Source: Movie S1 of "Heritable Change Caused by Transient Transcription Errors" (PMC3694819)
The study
The authors use the lac operon of Escherichia coli to ask whether errors made while transcribing the lac repressor gene, lacI, can affect a cell's lac expression state. They compare lacI alleles with an uninterrupted run of nine A's (A9, prone to transcription slippage) or an interrupted run, mainly by flow cytometry.

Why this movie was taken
It follows individual living cells. A single lacI A9 cell, not induced at the start (OFF), grows into a microcolony in a microfluidic chamber at 37°C, in minimal succinate medium with a maintenance level of the inducer TMG. gfp replaces lacA in the lac operon, so GFP fluorescence reports lac operon expression. Left: bright field. Right: GFP, blank until the microcolony is well established. Yellow and red outlines, drawn by the authors, mark two related cells and their descendants. Frames are on average about 60 min apart; some were lost to poor focus. GFP exposure is 100 ms, with display brightened, except the last frame (3000 ms), so its brightness is not comparable. No scale given.

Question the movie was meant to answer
What is the lac expression state of individual cells and their descendants as a microcolony grows in one shared environment?

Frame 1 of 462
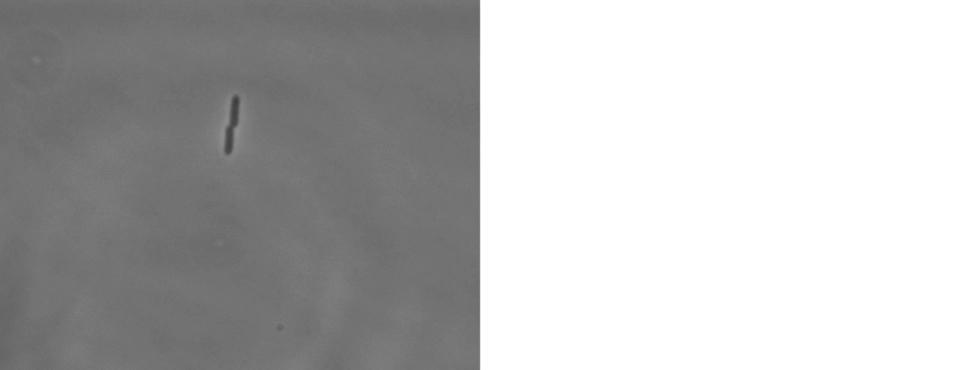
The founding E. coli cell has just divided or is finishing division: two rods lie end to end, slightly offset at their junction, so the lineage is at about two cells and shares one genotype and one medium.

In each cell, the LacI repressor, known from other work to be present at only about ten tetramers, binds the lac operators and blocks transcription of lacZ, lacY and, here, gfp in place of lacA. TMG inactivates LacI but is not metabolised, and LacY permease imports it, so the circuit feeds back on itself. At a maintenance level of TMG, a cell already rich in permease pumps in enough to stay ON, while a cell with little permease stays OFF. A brief lapse in repression could therefore become a heritable state without any DNA change.

The A9 run makes such a lapse plausible: RNA polymerase can slip on it, yielding frameshifted lacI mRNA and probably nonfunctional repressor. With so few repressors, a few faulty transcripts might matter, although ordinary expression noise or uneven partitioning at division could also trigger switching.

The cells are stated to start OFF. The frame cannot confirm this, because the blank GFP panel means no fluorescence is shown, not that the operon is silent.

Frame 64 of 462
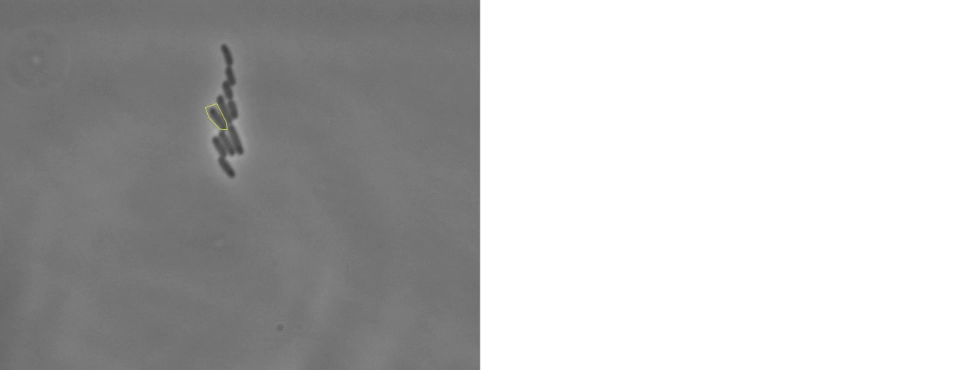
The two founders have grown and divided through a little more than two doublings, giving a microcolony of about ten cells. Both divided at about the same time to make four, and one new daughter swung alongside its neighbour, as rods do when end-to-end elongation buckles the chain. The later rise from four to about ten looks abrupt, probably because frames were lost rather than because growth sped up. Steady growth on succinate also argues against any early damage to this lineage.

Each division splits the few LacI tetramers and any permease between daughters, and growth dilutes what is not replaced. New lacI transcripts, including any slipped ones, must therefore rebuild each cell's repressor pool, giving every lineage its own chances of a lapse. The authors' outline includes both daughters of one founder at division, then follows just one, so it marks a chosen line of descent. It does not show that this cell has switched: GFP is still not displayed, leaving lac state unknown.

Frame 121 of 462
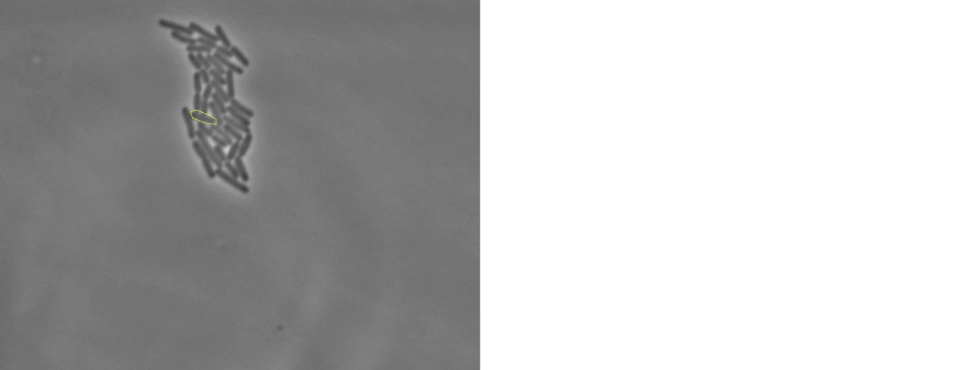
The microcolony has gone through about two more doublings, from roughly ten cells to around forty, and the chain has become a tightly packed, single-layered patch. Each rod lengthens along its own axis and pushes on its neighbours, so the files buckle, slide past one another and fill in sideways. The outlined cell elongated, then the outline passed to one shorter daughter, which is lengthening again while turning across the patch, probably pushed by its neighbours. It grows much like the cells around it.

Two doublings leave each cell about a quarter of any repressor inherited from its ancestor here, so most LacI now present was probably made from recent transcripts. With transcripts so rare, a slipped one could matter, and forty cells offer more chances for that than ten. Touching neighbours probably meet nearly the same TMG, which is not consumed, so later differences would point to intracellular causes. With GFP still not shown, lac state remains unknown.

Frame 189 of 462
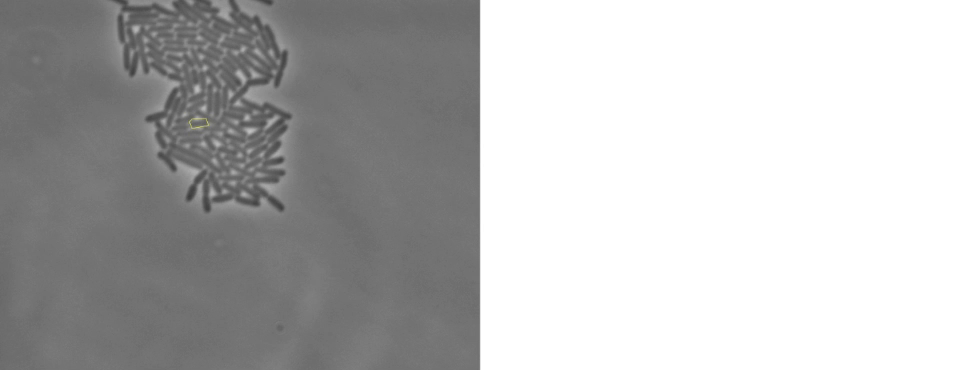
The microcolony keeps growing exponentially, from around forty cells to well over a hundred, and its far end now extends out of view. The cells still lie in one layer, swelling into two lobes joined by a narrow waist where the rods run partly lengthwise. Uneven pushing between locally aligned groups probably creates this shape. The outlined cell divides early, one daughter then roughly doubles in length, and after its division the outline again follows one short daughter. It keeps pace with its neighbours, so the tracked lineage shows no obvious growth defect.

More than six doublings have passed since the single founder. If it held about ten LacI tetramers, fewer than one cell in ten can still carry one of them, and founder permease is similarly diluted. Each cell's lac state must now rest on continuing lacI transcription, accurate or slipped, and on the permease loop. Which cells, if any, have lapsed is still unknown, because GFP is not shown.

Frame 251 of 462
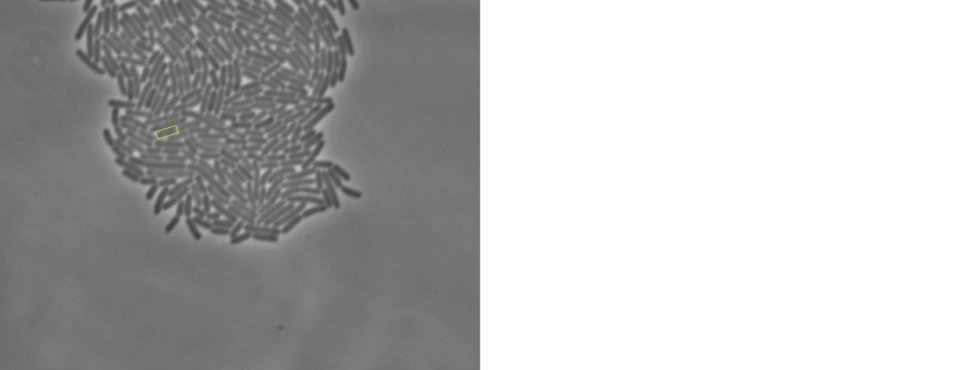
The microcolony about doubles in visible area, and the waist between its two lobes fills in as rods lengthen, divide and are pushed sideways into the gap. Interior cells, including the outlined one, grow as well as edge cells, so succinate and oxygen still reach the middle and there is no obvious local starvation to bias lac expression.

The outlined cell completes one cycle: it about doubles in length, bending slightly among its neighbours, then constricts at mid-cell, presumably under its FtsZ ring. The outline passes to one daughter, which is elongating again.

Each cycle also tests repression. In other work, rare complete dissociation of LacI from the operon gives a large burst of permease that can trigger induction [PMC5864076]; a passing replication fork probably displaces LacI too, leaving duplicated operators to be rebound from a tiny pool. If slipped transcripts have left that pool short of functional repressor, permease could be made, probably before dilution removes it. Whether this happened here is unknown, because GFP is still not shown.

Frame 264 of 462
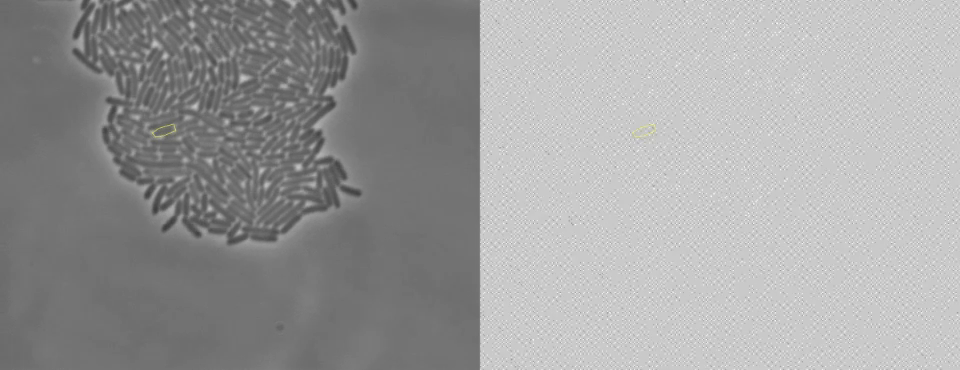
The microcolony shows no recognisable ON cell as the GFP panel first comes into use. No rod, including the outlined one, stands out from a nearly uniform, grainy field. Faint specks lie mostly over the colony, but they are scattered and do not trace cell bodies, so they probably reflect a weak colony-wide glow and not single induced cells. This fits LacI still holding the lac operon largely silent, but at 100 ms exposure basal leak or early induction could go undetected, and this pale panel may be a poor reading of fluorescence.

If the reading holds, it also limits the past. GFP is usually stable and lost mainly by dilution, so a cell fully induced a generation or two earlier should still glow. Brief lapses in repression, from slipped transcripts or other noise, may have occurred without making enough permease to lock on.

Growth is slight: the cells keep almost the same arrangement, and the outlined cell shifts a little without dividing, so little time has probably passed.

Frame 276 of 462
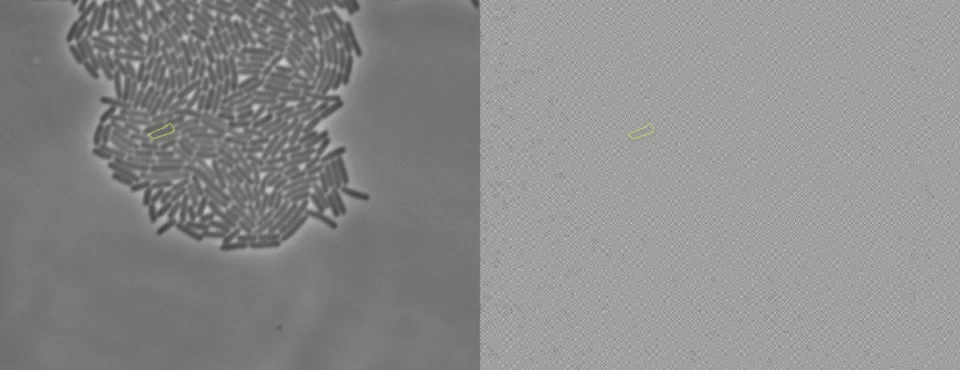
The microcolony grows by a fraction of a generation while its lac operons stay below visible expression. The outlined cell lengthens by roughly a tenth without dividing, and its neighbours shift outward so that the colony edge advances a little. This cell is therefore still building biomass normally, and its silence is unlikely to reflect a general failure of protein synthesis.

No cell body emerges in the GFP panel. The panel darkens evenly, inside and outside the colony, so this is a display or background change and not falling GFP in cells. The faint specks seen earlier also disappear, and stable GFP could not be diluted away with so little growth, which supports reading them as noise.

LacI is probably still holding each operon near its basal level. A cell that has just lost repression could still be missed, because GFP must be made, fold and mature before a 100 ms exposure detects it.

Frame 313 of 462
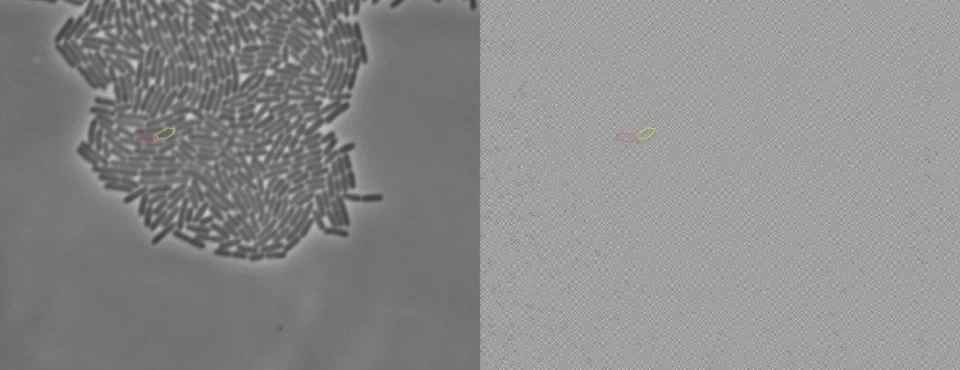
The tracked cell completes division, and both daughters are now followed, so one parent's cytoplasm has been split into two independent lac circuits. The sisters still lie end to end, one nearer the colony edge and one further in. The outer sister then lengthens modestly, while the inner one changes less, though hand-drawn outlines make that difference uncertain. Neighbours also grow, and the colony margin creeps outward.

Neither sister shows GFP, nor does any other cell body, so both appear to start life OFF. A brief brightening of the whole GFP panel, inside and outside the colony, is not induction.

These sisters make a close comparison: same parent, nearly the same TMG and almost certainly the same genotype. If the parent held about ten LacI tetramers and they split at random, a daughter would receive none only about once in 500 divisions. Partitioning alone is therefore unlikely to abolish repression. Uneven shares followed by missing or slipped lacI transcripts could probably lower it further, but nothing here shows that happening.

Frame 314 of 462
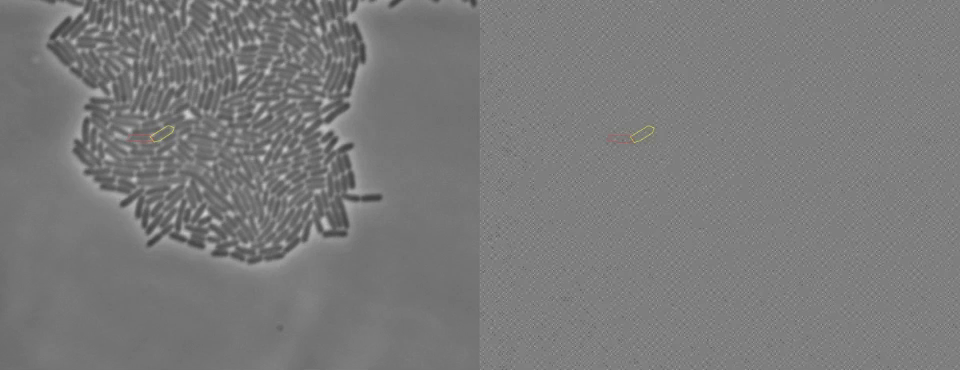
Both sisters keep growing with no sign of lac induction, and the inner one has now caught up. It lengthens by very roughly half while the outer one gains about a fifth, leaving the two similar in length. The lag I noted in the inner sister therefore looks like outline error or a temporary difference, not a lasting growth defect. Their neighbours have lengthened too, and a few longer rods near the colony margin now appear split by new septa, so growth and division continue around them.

Neither sister, nor any other cell body, shows GFP; the even darkening of the panel is not a biological change. Both circuits probably remain in the low-permease state, with LacI still occupying the operators most of the time. As the sisters enlarge, inherited repressor is diluted and must be replaced from each cell's own lacI transcripts. A lapse could now occur in one and not the other, but none is visible, and a very recent one would still be hidden by GFP maturation.

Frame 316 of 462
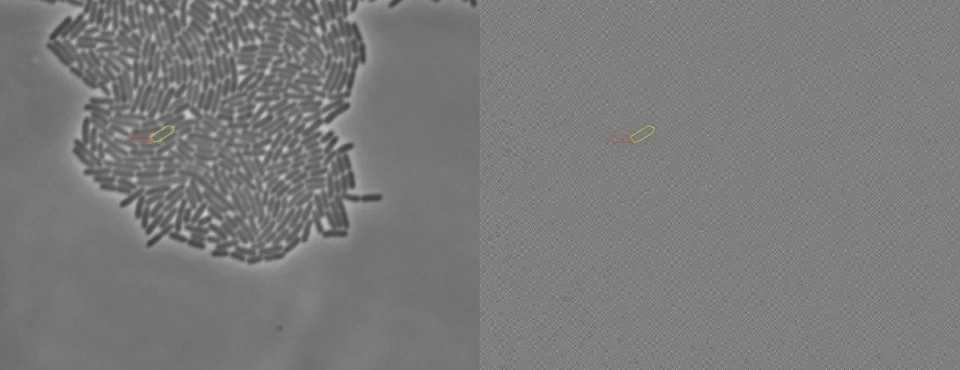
The microcolony shows no measurable change: both sisters keep the same length, position and end-to-end contact, no neighbour divides, and the colony edge stays where it was. No GFP-bright cell body appears either, so neither sister is visibly induced.

This is unlikely to be a growth arrest. The sisters lengthened clearly just before this, and it would be odd for every cell in the colony, edge and interior alike, to stop at once without even being nudged by a neighbour. These frames probably hold a single recorded time point, with real time advancing in jumps such as the one that preceded them. The absence of GFP here is therefore not fresh evidence that the OFF state is being maintained. LacI dilution, new lacI transcription and any slippage have probably had no additional time to act on the two circuits.

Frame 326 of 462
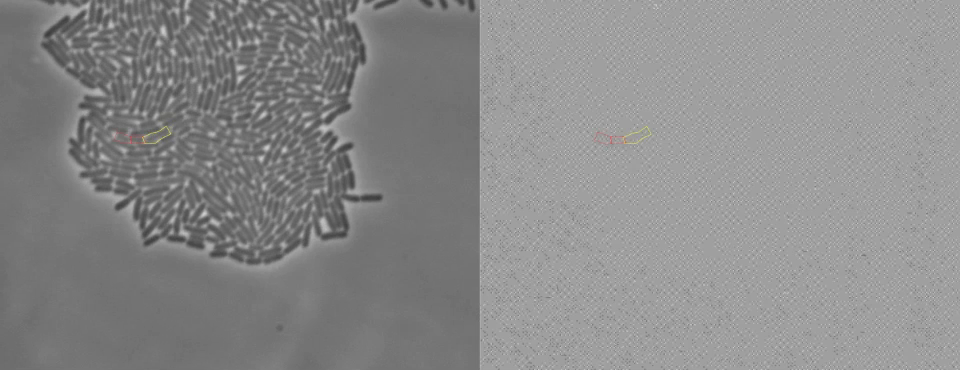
The outer sister has divided, so two tracked circuits have become three, all still without visible lac induction. Its two short daughters lie end to end and have been pushed slightly toward the colony margin. The inner sister has lengthened by roughly a fifth and bent between its neighbours, but has no outlined division yet. Sister division times commonly differ in *E. coli*, so this small offset needs no lac-related cause. Renewed growth supports reading the previous stillness as a repeated time point, not an arrest.

No tracked cell shows GFP, and the even brightening of the panel reports no induction. A small bright patch has appeared where the colony runs out of view, far from the tracked cells; it could be part of an unrelated cell starting to express GFP. The outer pair has now partitioned its repressor and permease once more. If the grandparent held ten LacI tetramers split at random, each outer daughter has about a 6% chance of inheriting none of those originals. Repression there probably depends increasingly on repressor made since, so a missing or slipped lacI transcript could matter more, though no lapse is visible in the tracked cells.

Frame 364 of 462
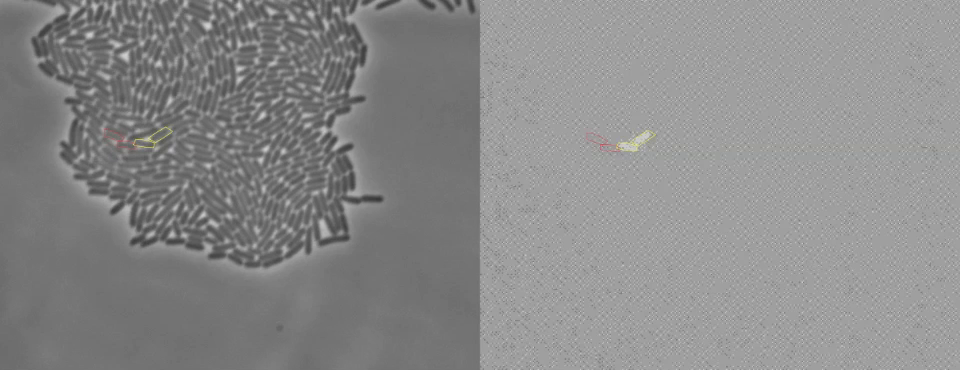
The inner sister's lineage has switched the lac operon ON. The inner sister divides, and at the first time point showing its two daughters GFP is already faintly present, clearest in the one nearer the colony edge; one time point later both are filled. The signal stays confined to these two cells as the panel background rises and falls, so it is real expression. The outer sister's two daughters and their neighbours remain dark despite nearly the same TMG, so the cause probably lies inside this lineage.

Two independent lapses at once would be unlikely. Repression probably failed in their mother before or near division, and both daughters inherited permease, mRNA or GFP not yet mature, with the permease loop then amplifying expression. GFP so soon after division strengthens that reading, and the mother's dark appearance need not mean her operon was still silent. A slipped lacI transcript could explain this, but so could ordinary noise or a new mutation.

The patch at the boundary of the imaged area brightens as the tracked daughters first show GFP, then weakens as that part of the colony is pushed out of view. It is probably a separate, unrelated GFP-positive cell whose fate is lost. All four tracked cells lengthen, so induction brings no obvious growth cost yet.

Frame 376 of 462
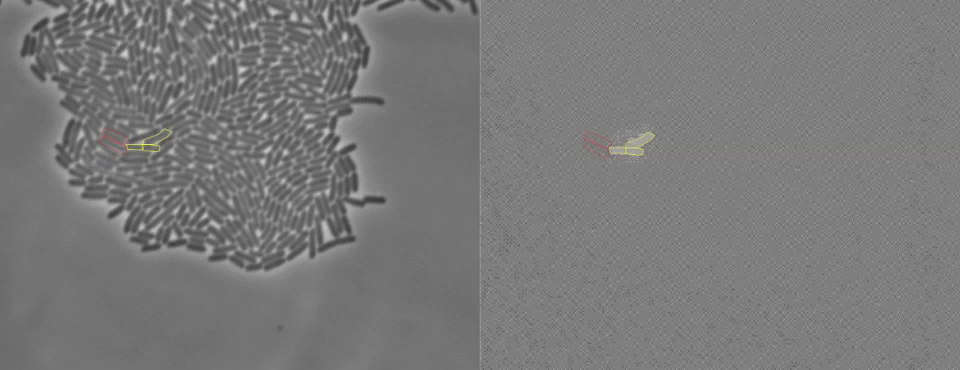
The ON state now passes through a division. One of the two induced cells, the one nearer the colony edge, splits into two short daughters that both carry GFP. Its induced sister lengthens and bends without dividing, making three ON cells. The outer sister's two daughters also lengthen and are pushed from end to end to side by side, yet stay dark while touching the ON group, so the switch has not spread to them.

Each new daughter probably inherited about half the permease, enough to keep importing TMG. Even if accurate lacI transcription has resumed, that TMG can inactivate the new repressor, so a brief lapse could outlast its cause. One division is weak proof, because stable GFP would be inherited even if synthesis had stopped, and the dimming of the whole panel prevents comparing expression levels. An ON cell has divided before its OFF cousins, although they were born earlier, so induction still shows no obvious growth cost.

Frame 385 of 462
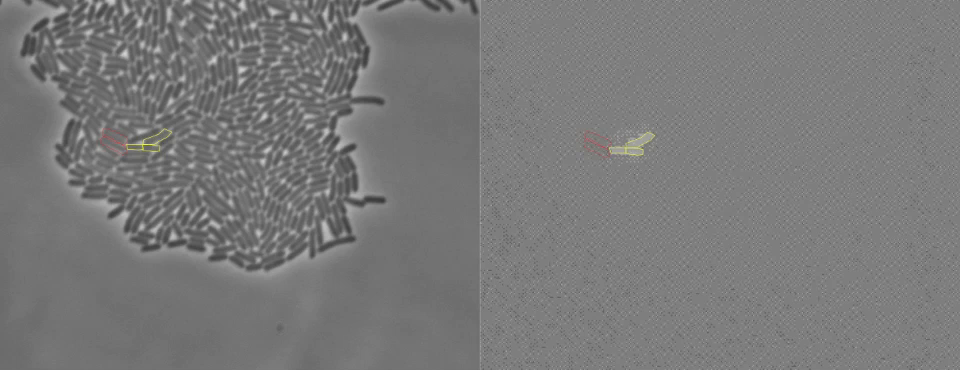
The lac states do not visibly change: the same three related cells carry GFP, and their two outlined OFF cousins and all other cells stay dark. The ON cells neither lengthen nor divide, and their neighbours throughout the colony keep the same lengths, contacts and arrangement.

A sudden arrest of every cell is unlikely in a colony that was growing just before, so this is probably the same recorded time point held over several frames. GFP persisting here therefore adds no evidence that the ON state is stable, and the dark cousins add none for continued repression. Permease dilution, new lacI transcription and GFP turnover have probably had no extra time to act. Whether the permease loop is sustaining expression, or the cells merely hold inherited GFP, can be judged only after more growth, when passively inherited GFP would be roughly halved at each doubling.

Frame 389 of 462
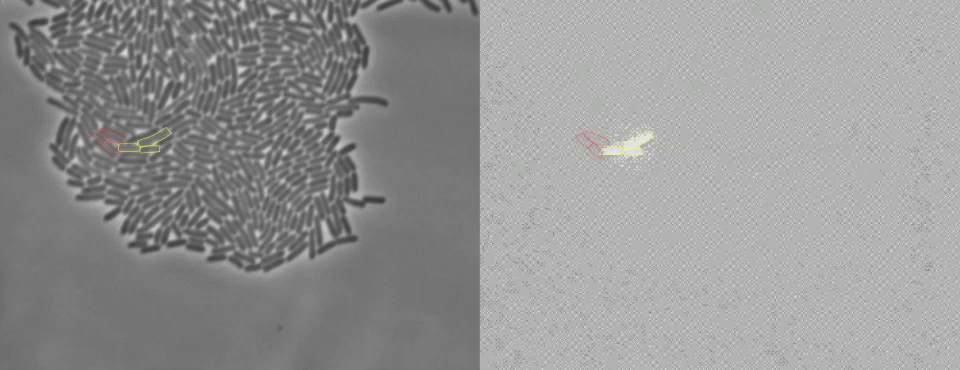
The ON cells are probably still making GFP, which points toward an active lac operon and not just inherited protein. All three lengthen by very roughly a fifth without dividing, so passive GFP would have been diluted slightly. Instead, their signal rises a little even relative to the panel background, which has itself brightened. The rise is small, and late maturation of GFP made earlier could contribute.

Continued expression is what the permease loop predicts: LacY brings in TMG, which keeps LacI off the operators even if accurate repressor is being made again. Persistent loss of functional repressor would look the same here.

One of the two OFF cousins divides, so the outer sister's lineage now holds three cells, all dark beside the ON cells: neither contact nor shared TMG has spread induction, and OFF cells divide normally without inducing. A few bright grains have appeared deeper in the colony, far from this family, too few to outline a cell. Neighbours shift and the colony margin advances, supporting the earlier reading of a held time point, not an arrest.

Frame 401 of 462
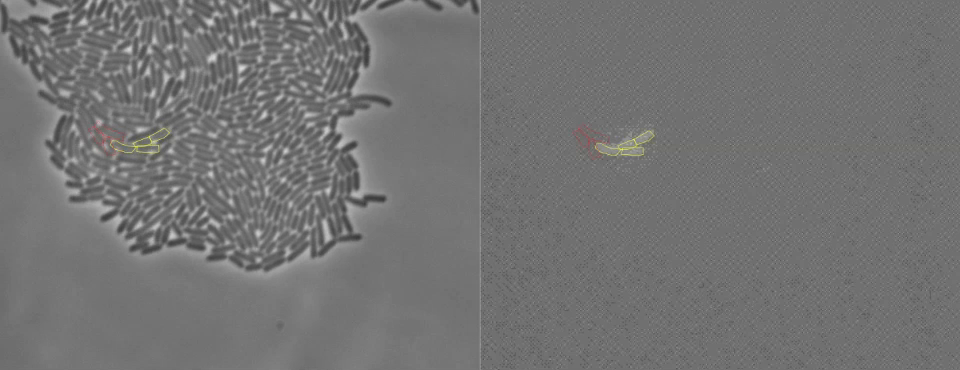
The ON state has passed through its second division, so all four granddaughters of the inner sister now carry GFP. The longer, bent ON cell has split, about two sampled steps after its sister did. The earlier-divided pair has pushed toward the colony margin, displacing the three OFF cousins, which stay dark.

Both branches of the induced lineage have kept GFP through a cell cycle, as expected if each daughter inherits enough LacY to keep importing TMG and inactivating LacI. The whole panel has dimmed, but relative to that background the ON signal is about as strong as before, where passive inheritance over a cell cycle would have roughly halved it. That favours continuing GFP synthesis, with some caution because the display was rescaled. A few bright grains persist deeper in the colony, possibly an unrelated cell with weak GFP.

Both ON cells have now divided, whereas one of the two OFF cousins has; such small numbers show no obvious growth cost of induction.

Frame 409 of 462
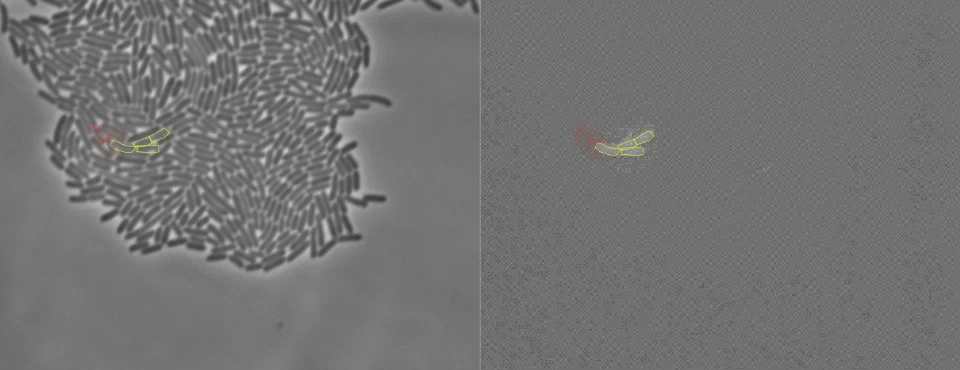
The lac states stay as they were: the four granddaughters of the inner sister carry GFP, while their three OFF cousins stay dark. No tracked cell lengthens or divides, and neighbours throughout the colony keep the same lengths, contacts and gaps, so this is most likely the same recorded time point held again and not a growth arrest.

The unchanged GFP therefore does not show that the permease loop is sustaining expression, and the dark cousins give no new evidence that LacI is still holding their operons. Nor do the faint grains deeper in the colony gain support by persisting. The four ON cells have probably had no extra time to dilute LacY, make fresh repressor or lose inherited GFP. Separating active expression from inheritance more firmly still needs further growth, and at a comparable exposure.

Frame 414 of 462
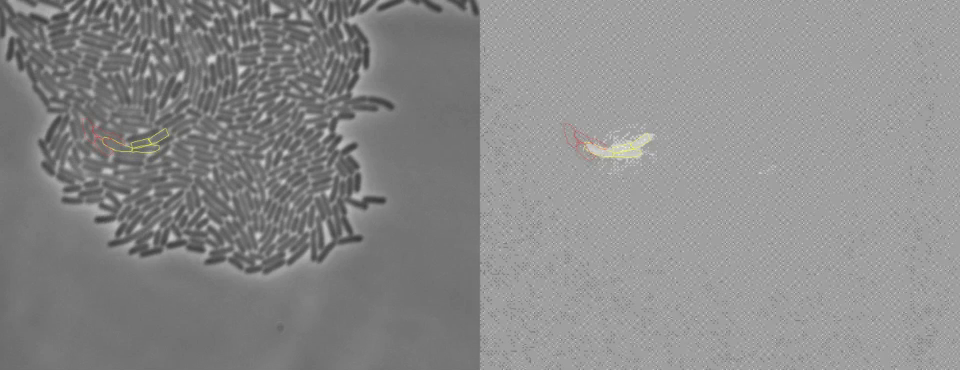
The ON lineage grows while keeping its GFP. The two longer induced cells lengthen by very roughly a tenth to a quarter, the other two change less, and the group pushes toward the colony margin, so this is a new time point and not an arrest. The whole panel has brightened; relative to that background the ON signal is about unchanged even though growth has diluted existing GFP. That fits continuing lac expression sustained by imported TMG.

The three OFF cousins are pushed around the end of the ON group and stay dark, even where they touch it, so contact with induced cells still does not induce them.

A faint spot deeper in the colony, at nearly the same place in both frames, is now clearer. It could be an unrelated cell starting to induce, or noise; if real, it would suggest a second, independent lapse.

